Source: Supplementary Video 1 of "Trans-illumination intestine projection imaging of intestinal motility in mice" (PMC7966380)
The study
The authors build a near-infrared system for imaging the intestine of awake, unrestrained mice from below. A tracking camera follows two markers on the back, and motors keep an 808 nm light spot over the abdomen while a camera under the platform records the light passing through the body.

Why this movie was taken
It is the earliest of three time points filmed in free-moving mice (21 min, 70 min and 2.5 h after gavage). The mice are six-month-old female ND4 Swiss Webster, fasted 24 h, with belly and back shaved. They are gavaged with 200 µl of BNc micelles, which absorb 808 nm light, so contrast-filled gut appears dark against brighter tissue. Single greyscale panel. For analysis, frames are rotated and shifted to hold the body in place, then cropped; this file appears to be so treated. Stated acquisition rate 15 Hz; no clock or scale bar visible in the frames seen.

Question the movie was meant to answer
21 min after gavage, where is the contrast agent, and how, if at all, do the dark regions change in shape, position or darkness over time?

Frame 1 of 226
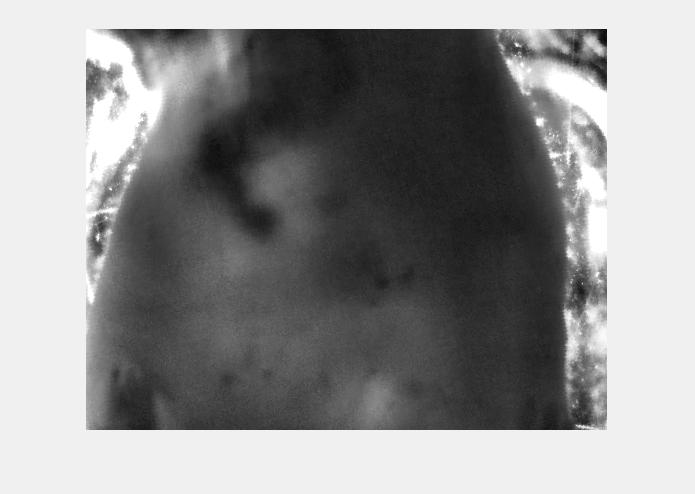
The upper gut of an awake mouse is handling a liquid meal, and 21 min after gavage some of it has probably left the stomach. BNc micelles absorb 808 nm light, so contrast-filled lumen should cast a shadow in the light crossing the abdomen. The strongest shadow is a short, oblique band beside the midline with a rounded lower end, as expected of a filled bowel segment. If the narrower end of the trunk is headward and the view is unmirrored, the band lies on the animal's right, which fits the proximal duodenum.

The broad, diffuse shading across the opposite flank and toward the head is harder to assign. Contrast-filled stomach, blood-rich liver, thicker tissue or uneven illumination could all contribute. The small spots farther down may be skin features or traces of contrast.

In the small intestine generally, interstitial cells of Cajal pace the smooth muscle with slow waves, while enteric neurons shape the contractions into mixing (segmentation) or propulsion (peristalsis). The movie will probe whether the filled segment narrows, shifts or empties. The band is already uneven, darkest at its upper part and narrower midway, but one frame cannot separate a contraction from a bend, uneven filling or differences in depth.

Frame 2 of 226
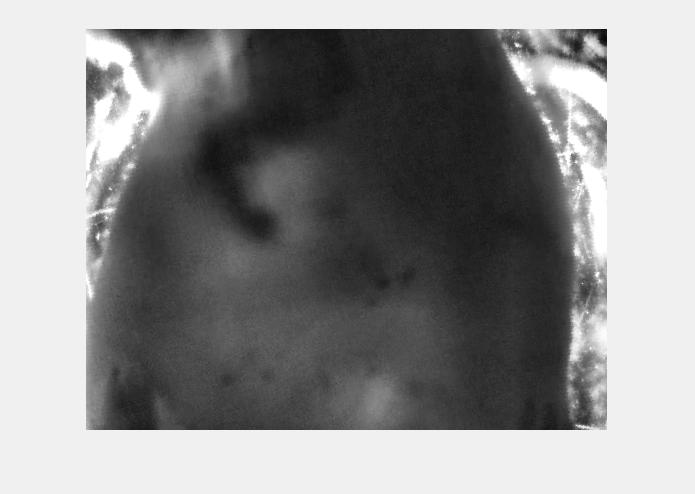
The gut shows no clear motor event in this step. The contrast-filled band keeps its oblique course, dark upper part and rounded lower end, and the slight softening of its outline is too small to call a contraction. The small spots farther down also hold their places. If successive frames are 1/15 s apart, this is expected: slow waves in the mouse small intestine generally recur every one to two seconds, so only a few percent of a cycle would have passed.

The body wall changes more than the bowel. The flank opposite the band bulges slightly outward, while the near flank barely moves. Breathing or a small postural shift could do this, and one step cannot separate them. It does show that the soft trunk still deforms after whole-body alignment, so a shift of the band will count as motility only if the bowel changes relative to its surroundings.

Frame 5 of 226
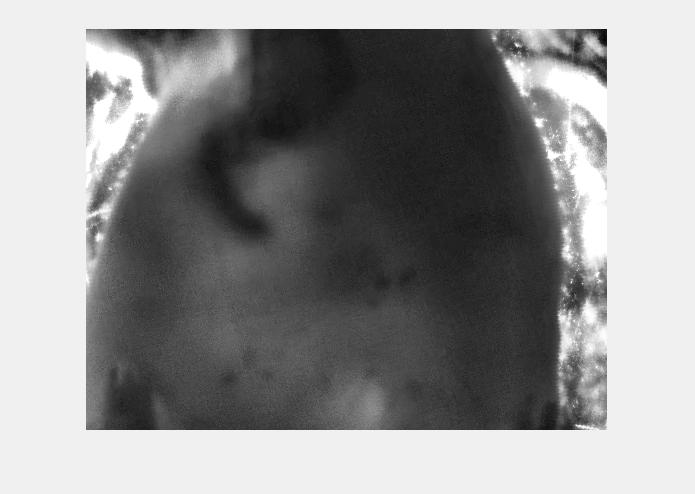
The abdomen deforms, and the filled bowel changes shape with it. The band bends from a nearly straight course into a smooth arc, and its blunt lower end becomes slimmer and fainter. The spots farther down stay almost in place, so this is more than a shift of the whole image.

Most of the change comes as the opposite flank draws inward, reversing the earlier bulge. That timing favours breathing or a postural shift that squeezes or tilts the loop. A local contraction pushing contrast away from the lower end remains possible. At 15 Hz the interval is only 0.2 s, a small part of a slow-wave cycle, and no indentation travels along the band.

The shadow headward of the band now resolves into a rounded lobe that meets its upper end. If the band is duodenum, this lobe could be contrast in the distal stomach, making the junction the pyloric region. That is a guess, since liver or an overlapping loop could look similar.

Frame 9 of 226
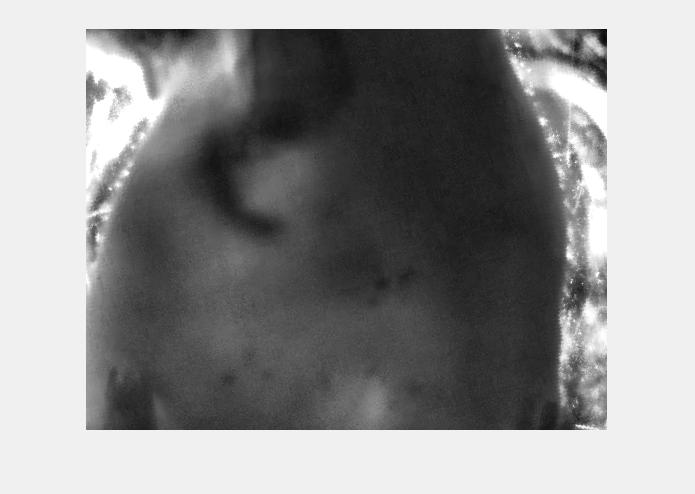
The filled bowel keeps curling while the body wall moves in and then back out, so flank squeezing alone no longer explains its change in shape. The opposite flank draws in slightly and then swings outward within about 0.27 s at 15 Hz, probably from breathing or a postural movement. The band's lower end does not reverse with it: it reaches steadily toward the midline, turning the arc into a hook, while the nearby spots and the band's upper end hardly move. This weakens my earlier preference for a squeeze or tilt tied to the flank.

Longitudinal muscle could be swinging the loop, or circular muscle could be pushing contrast into a segment already curved that way. Rotation of the loop in depth remains possible. The narrowest stretch seems to shift from near the tip a little way toward the upper band, as a travelling contraction would, but the trunk moves too much to be confident. The upper part stays dark, so the segment is not visibly emptying, and the headward lobe still meets it without visible transfer.

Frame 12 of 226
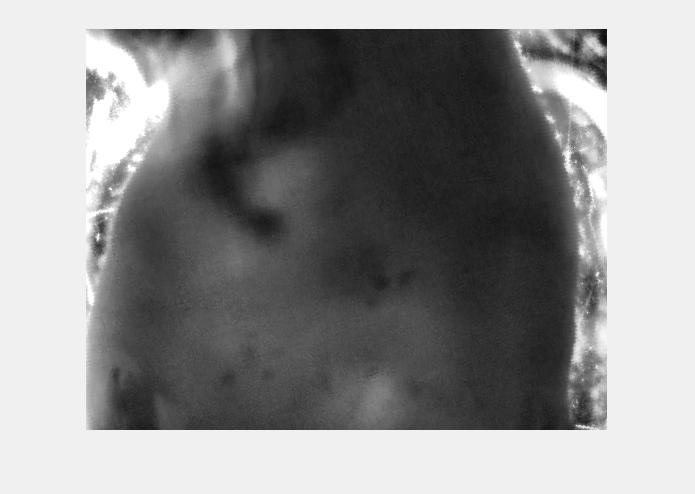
The filled bowel stops curling and begins to redistribute or refocus its contents. The lower end no longer gains ground toward the midline. It holds its position and rounds into a darker, blunter knob, while the stretch just above it looks a little narrower and less even, so the smooth hook becomes faintly lobed. Circular muscle could be tightening just above the tip and pressing contrast into it, or the tip could be relaxing and refilling, but 0.2 s at 15 Hz is too short to show a full squeeze and release.

The trunk offers a competing explanation. Both flank edges shift the same way while the belly spots stay nearly fixed, which suits a roll or sway better than an expanding breath, so my earlier breathing reading is weaker for this step. A roll could tilt the loop in depth and change its shadow without muscle action. The headward lobe also pales near the junction, which could reflect either cause and is not evidence of emptying.

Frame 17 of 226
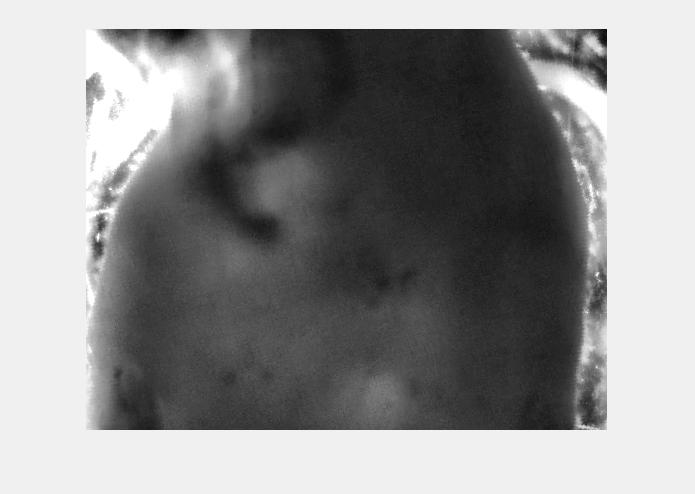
The filled bowel passes its fullness from the tip into the stretch above it, and the tip then slims. Over this 0.33 s interval (at 15 Hz) the knob is fullest at the start. The stretch just headward of it thickens next, and by the end the band tapers toward a smooth hook again. A contraction or a change of filling that begins at the tip and moves toward the upper band would produce this order.

The opposite flank swings outward mainly in the last two steps and may exaggerate the final taper, since tilting the loop changes the depth of contrast the light crosses. The near flank and belly spots move much less. The flank does not set the shape in any simple way: it also moved outward while the knob was forming at frame 12.

The edge of the headward lobe darkens beside the junction near the end. This might be antral contents pressed toward the pylorus, but its timing fits the trunk movement. The band remains dark, without visible emptying.

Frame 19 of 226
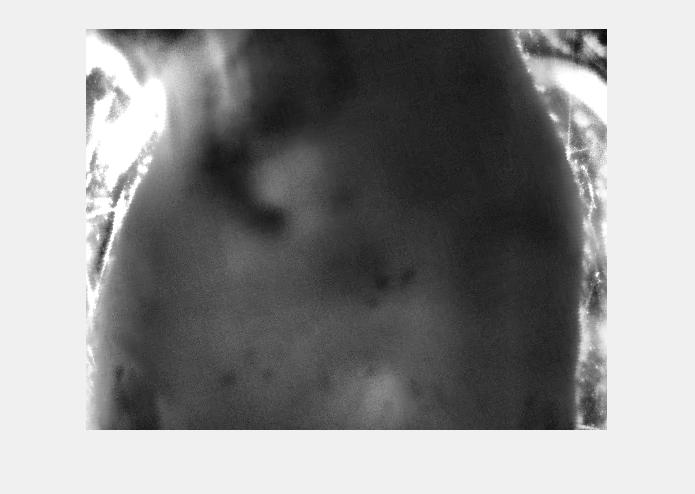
The trunk bulges and then narrows, and the filled bowel changes shape with it, which supports passive deformation for this step. In the first 1/15 s (at 15 Hz) the opposite flank swings farther outward and the tissue inside the hook brightens. In the next step both flanks draw in sharply, by similar amounts. At the same moment the hook opens into a straighter, broader band with a blunter end, and the belly spots hardly shift. Breathing out, abdominal wall tensing or a small twist could each press or tilt the loop this way.

The dark rim of the headward lobe fades as the upper band and junction broaden. If these are antrum and duodenum, this could look like a squirt through the pylorus. However, smooth muscle generally takes a good fraction of a second to contract, so a change in the depth of contrast crossed by the light is more likely. The spots sharpen while the lobe softens, so a shift in focus may contribute.

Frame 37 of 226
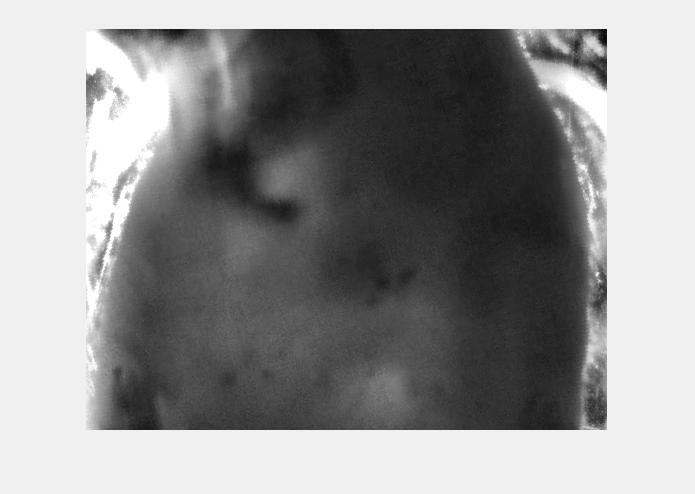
The filled bowel probably contracts locally here, because it changes shape while the trunk around it is fairly still. The opposite flank swings outward during the first 0.4 s or so (at 15 Hz), then both flanks nearly hold their positions. Over that time the lower end swells into a dark knob, set off from the dark upper mass by a narrower, paler stretch. The fullness then moves headward: the stretch above the knob thickens over the next 0.3-0.4 s while the tip slims, the outline evens into an arc, and the tip turns toward the midline. By the end the narrow part lies above the tip again.

This knob follows the one at frame 12 by about a second, although two appearances do not establish a rhythm. The order, tip first and upper band later, fits circular muscle contracting in a wave that travels along the loop better than a squeeze that starts midway. I leaned too heavily on trunk movement at frame 19. Rotation in depth remains possible. The upper end stays dark throughout, so the wave moves fluid within the filled segment without visible emptying.

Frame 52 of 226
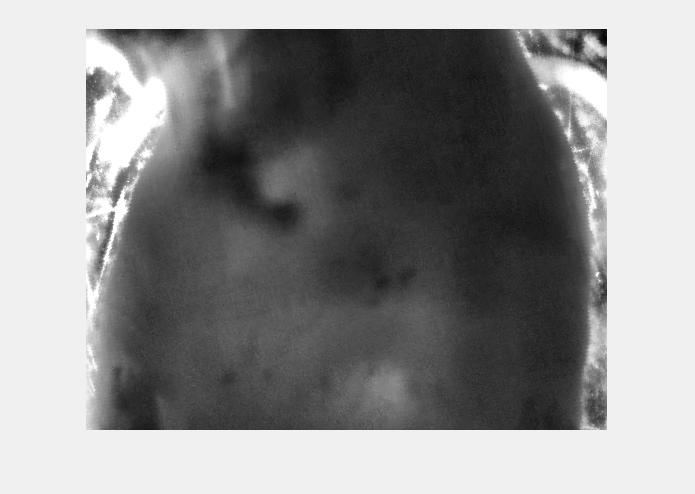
The filled bowel goes through another round of squeezing and refilling, and this strengthens the case for a repeating contraction. From the slim hook, the lower end swells within about 0.3 s (at 15 Hz) into a dark, round knob, with a narrower, paler stretch above it. The fullness then moves headward: the stretch above refills over the next 0.3-0.6 s as the tip slims and reaches toward the midline again. The knob then starts to return. The flanks and belly spots stay nearly still for most of this, so posture is a weak explanation, although the near side shifts in the last step.

Hook to hook takes roughly 0.9 s. That is slow for awake mouse breathing, about 150 per minute in conscious CD-1 mice (PMC5974713), and fast beside the roughly 40 per minute reported for contractions of the proximal small intestine in unanaesthetised mice (PMC7817771). Cajal-cell pacing is plausible but unproven. The swelling again passes from tip to upper band without lasting loss of darkness. The faint patch beyond the tip, present since the first frame, stays unconnected to it and could be a deeper loop; it does not demonstrate transfer.

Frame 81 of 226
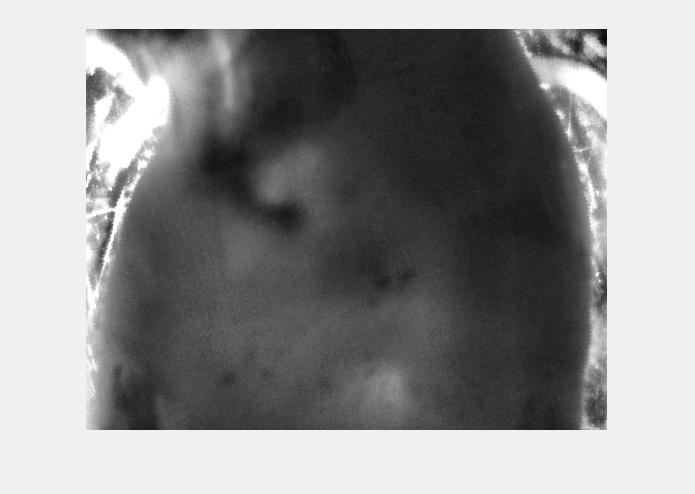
The filled bowel completes two more rounds of swelling and slimming in about 1.9 s (at 15 Hz), so the motion now looks rhythmic. Its lower end rounds into a dark knob, slims and extends toward the midline, shortens back into a knob, then extends again. By the end a small knob is forming below a narrower stretch. Knob to knob takes about 1 s and the hooks are about as far apart, while the flanks and belly spots barely move. Cajal-cell pacing fits, although about 60-65 per minute is fast for mouse small intestine, where about 40 is reported in vivo (PMC7817771).

The first swelling fills most of the lower loop almost at once, but the second clearly begins near the tip and moves headward over 0.2-0.3 s before the tip slims. Circular muscle therefore probably contracts in a short wave that sets out from the tip, or beyond it, and presses contents toward the upper band. Longitudinal muscle could shorten the loop as well. Darkness persists and the faint patch beyond the tip does not grow, so no net transport away from the segment is visible.

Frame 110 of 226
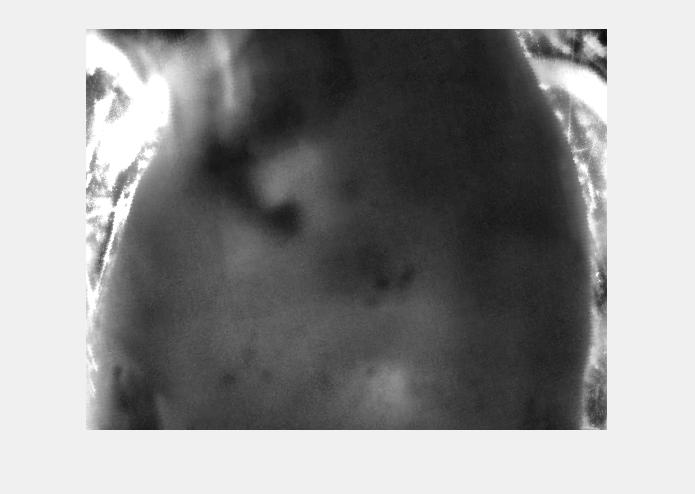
The filled bowel keeps repeating the same travelling change in shape. Over about 1.9 s (at 15 Hz), its lower end rounds into a knob, slims into a hook reaching toward the midline, swells into a broad dark knob, extends again and ends blunt. Each knob passes its fullness headward: the stretch above is thickest 0.2-0.3 s after the tip, just as the tip begins to slim. Matching shapes return about 0.9 s apart, with one hook between successive knobs, while the flanks and belly spots hardly move.

Breathing is a poor explanation. A push from the diaphragm should shift or tilt the whole loop together, whereas here the tip and the upper part of the loop swell at different times. It would also usually be faster than this in an awake mouse. A wave of circular muscle contraction running from the tip toward the upper band fits better, although the rate is fast for slow waves and rotation in depth could still add to the effect.

The upper band stays dark, and the faint patch beyond the tip does not visibly grow, so no net transport out of the segment is evident.

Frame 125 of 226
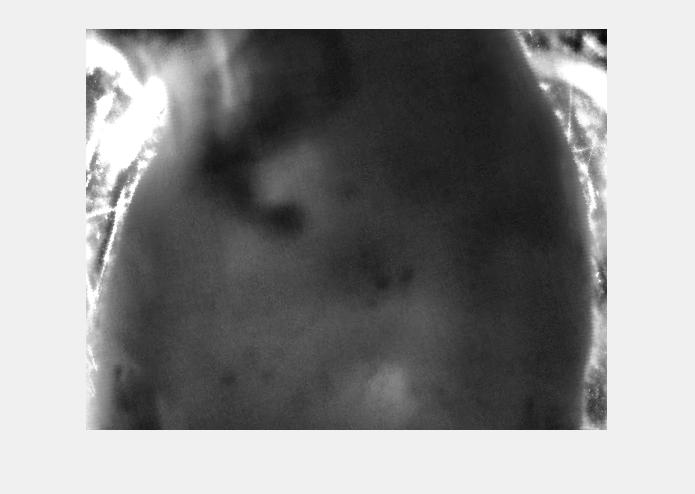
The filled bowel completes one more cycle, and the fullness again travels headward. The lower end is a rounded knob at first; the stretch above it thickens over about 0.25-0.4 s (at 15 Hz) as the tip slims and extends toward the midline. The hook stays slender briefly, then the tip thickens into a knob again by about 0.9 s. The hook falls midway between knobs, with flanks and belly spots nearly still. Because awake mice generally breathe faster and the parts of the loop swell in turn, a travelling muscular contraction, possibly paced by Cajal cells, looks likelier than breathing. At about 65 cycles per minute it remains fast for mouse duodenum.

Late in the cycle, the headward lobe darkens along its edge and joins the upper band more continuously. If the lobe is antrum, contents may be gathering near the pylorus. The neighbouring pale tissue also dims, so a change in light or depth could contribute, and no bolus visibly crosses the junction.

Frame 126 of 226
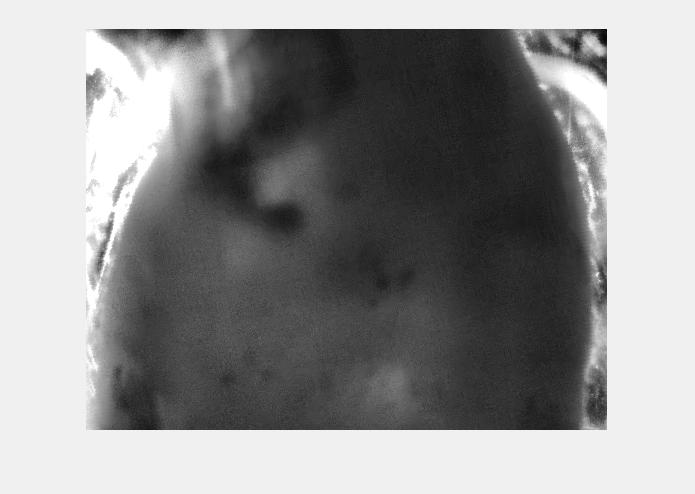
The filled bowel shows no new contraction in this step, which lasts about 0.07 s at 15 Hz. Its lower end remains a dark, rounded knob in the same place, only slightly more compact, and joins the upper band through the same slimmer stretch. That fits the knob phase of the recurring cycle, since such a short step is too brief to show muscle shortening or relaxing.

The upper band and the edge of the headward lobe pale slightly, and the band's outer margin recedes. Contrast cannot plausibly have drained away this fast, and nothing darkens downstream to receive it. The tissue along the near flank brightens at the same time, and the belly spots sharpen, so a small trunk movement or a change in lighting or focus is likelier. The lobe darkening I noted at frame 125 is therefore weak evidence for contents gathering at the pylorus, whereas the steadier knob remains better evidence of bowel shape.

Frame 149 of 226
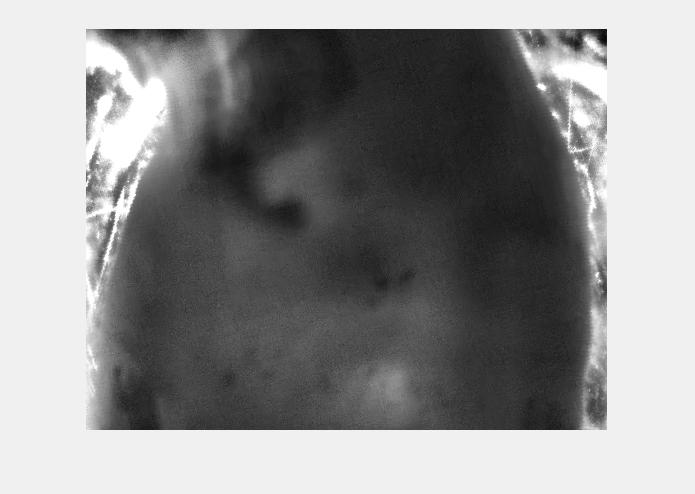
The filled bowel keeps its rhythm, but the strength of its contractions varies. Over about 1.5 s (at 15 Hz), the lower end starts as a knob, then at about 0.4 s its neck narrows and the tip reaches only slightly toward the midline. The tip swells again into a broad, angular end that is fullest at about 0.9 s, slims into a slender hook by about 1.3 s, and is returning to a knob at the end. Both narrowings fall where a 0.9 s cycle puts them; the first is simply weaker, and no direction of travel can be made out in it. In the second, stronger cycle the fullness starts at the tip and moves headward as the hook forms.

Slow waves can recur steadily while contractions vary in strength, because enteric nerves govern how strongly muscle responds, so a muscular wave fits this pattern. The surroundings of the near flank change a little during the final return, so a small body movement may have helped there. The upper band stays dark and no contrast appears to advance beyond the tip, so net transport is still not evident.

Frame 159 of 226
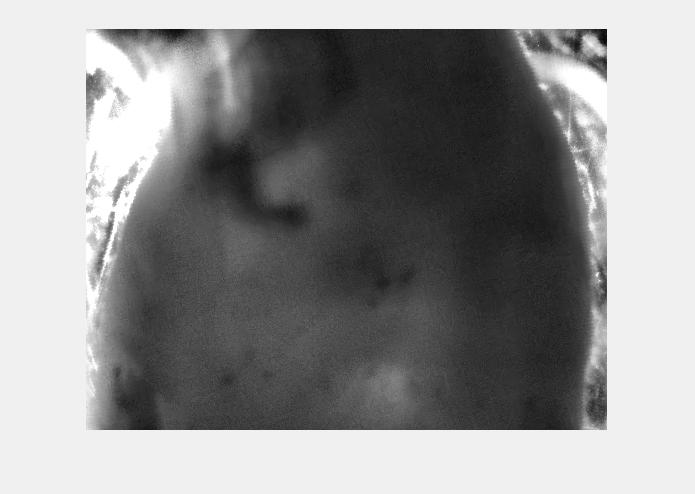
The filled bowel finishes swelling and then slims into a hook, a graded cycle that fits a muscular rhythm. Over this roughly 0.67 s (at 15 Hz), the lower end enlarges into its roundest knob by about 0.2 s. Its fullness then passes into the stretch above while the tip narrows, and a slender tip reaches toward the midline at the end. The previous hook came about 0.9 s earlier, so the period holds. The flanks stay nearly still until the last step, so the slimming is well under way before the near flank shifts. That movement may exaggerate the final hook.

Circular muscle probably starts to squeeze at the tip and the squeeze then moves headward, pressing contents toward the upper band, though longitudinal shortening or rotation remains possible. The upper band stays dark and nothing clearly advances beyond the tip, so the segment is not seen to empty in either direction.

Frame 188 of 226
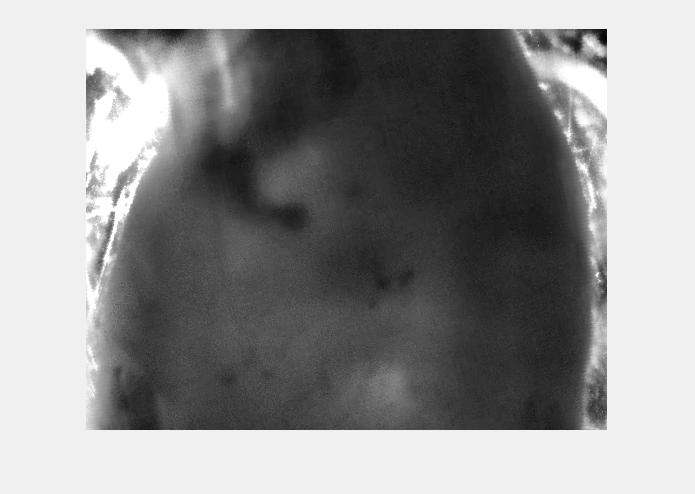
The filled bowel completes two more cycles, each passing through a similar sequence of shapes, which strengthens the case for an organised rhythm. Over about 1.9 s (at 15 Hz), the slender hook shortens into a blunt knob, fills out into a smooth, thicker arc, then slims and reaches toward the midline, and the sequence repeats. Both knob to knob and reach to reach take about 0.9-1.0 s, while the flanks and belly spots barely move. Pacing by Cajal cells remains plausible but is not shown directly.

The sequence of shapes is a wave passing along the loop. The knob is fullness at the tip, the thick arc is that fullness moving headward, and the hook is the tip narrowing behind it. At the end, the stretch above the tip is thin and paler while the tip is already dark and bulbous again: the narrow part has moved headward off the tip, which is refilling. Circular muscle contracting in turn along the loop would do this, although longitudinal shortening or rotation in depth could still contribute. The upper band stays dark and no contrast advances beyond the tip.

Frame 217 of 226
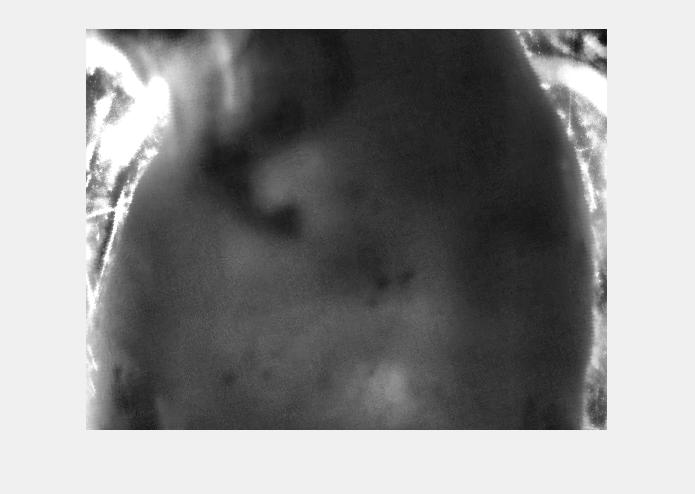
The filled bowel runs through two more cycles, and its shapes recur closely enough to point to a steady rhythm. Over about 1.9 s (at 15 Hz), a narrow neck with a bulbous tip fills into a thick, blunt knob, slims into a hook reaching toward the midline, then repeats the series and ends as an angular knob. Each matching shape returns after about 0.9 s, roughly 65 per minute, while the flanks and belly spots barely move.

The pale neck with a full tip comes after the slender hook and before full swelling, as expected if the narrowing moves headward off the tip. Circular muscle probably squeezes the tip first and the neck about 0.2 s later, and each part relaxes and refills in the same order, tip before neck. Fluid is therefore probably pressed toward the upper band and the tip refills behind the squeeze, though the image shows width and darkness and not flow. Rotation of the loop could still contribute.

If the upper band leads to the pylorus, this is a backward (retrograde) wave; if the band is downstream, it is forward. Isolated mouse jejunum shows waves in both directions (PMC10703907). The upper band stays dark and nothing advances beyond the tip.

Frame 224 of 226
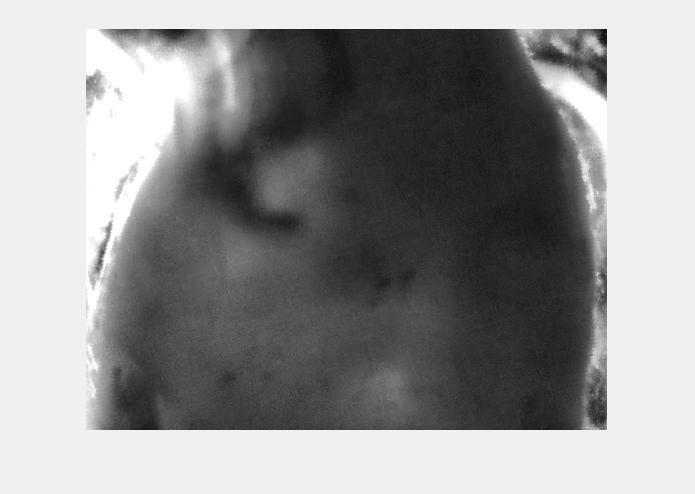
The filled bowel goes through the slimming half of its cycle, and its fullness again passes from the tip toward the upper band. Over about 0.47 s (at 15 Hz), the angular knob first rounds off while the stretch above it thickens. By about 0.27 s the tip is shrinking and the two merge into an even arc, which then tapers into a slender hook reaching toward the midline. Circular muscle near the tip is probably tightening while the segment above it still accepts fluid, the same headward sweep seen in earlier cycles; longitudinal shortening or rotation of the loop could look similar.

The flanks stay nearly still until the last step, when the near flank draws in sharply and the upper band pales. Slimming was already well advanced, so this movement did not start it, but it may exaggerate the final hook. The paling is too abrupt for emptying, and nothing clearly darkens beyond the tip, so no contrast is seen to leave the segment.

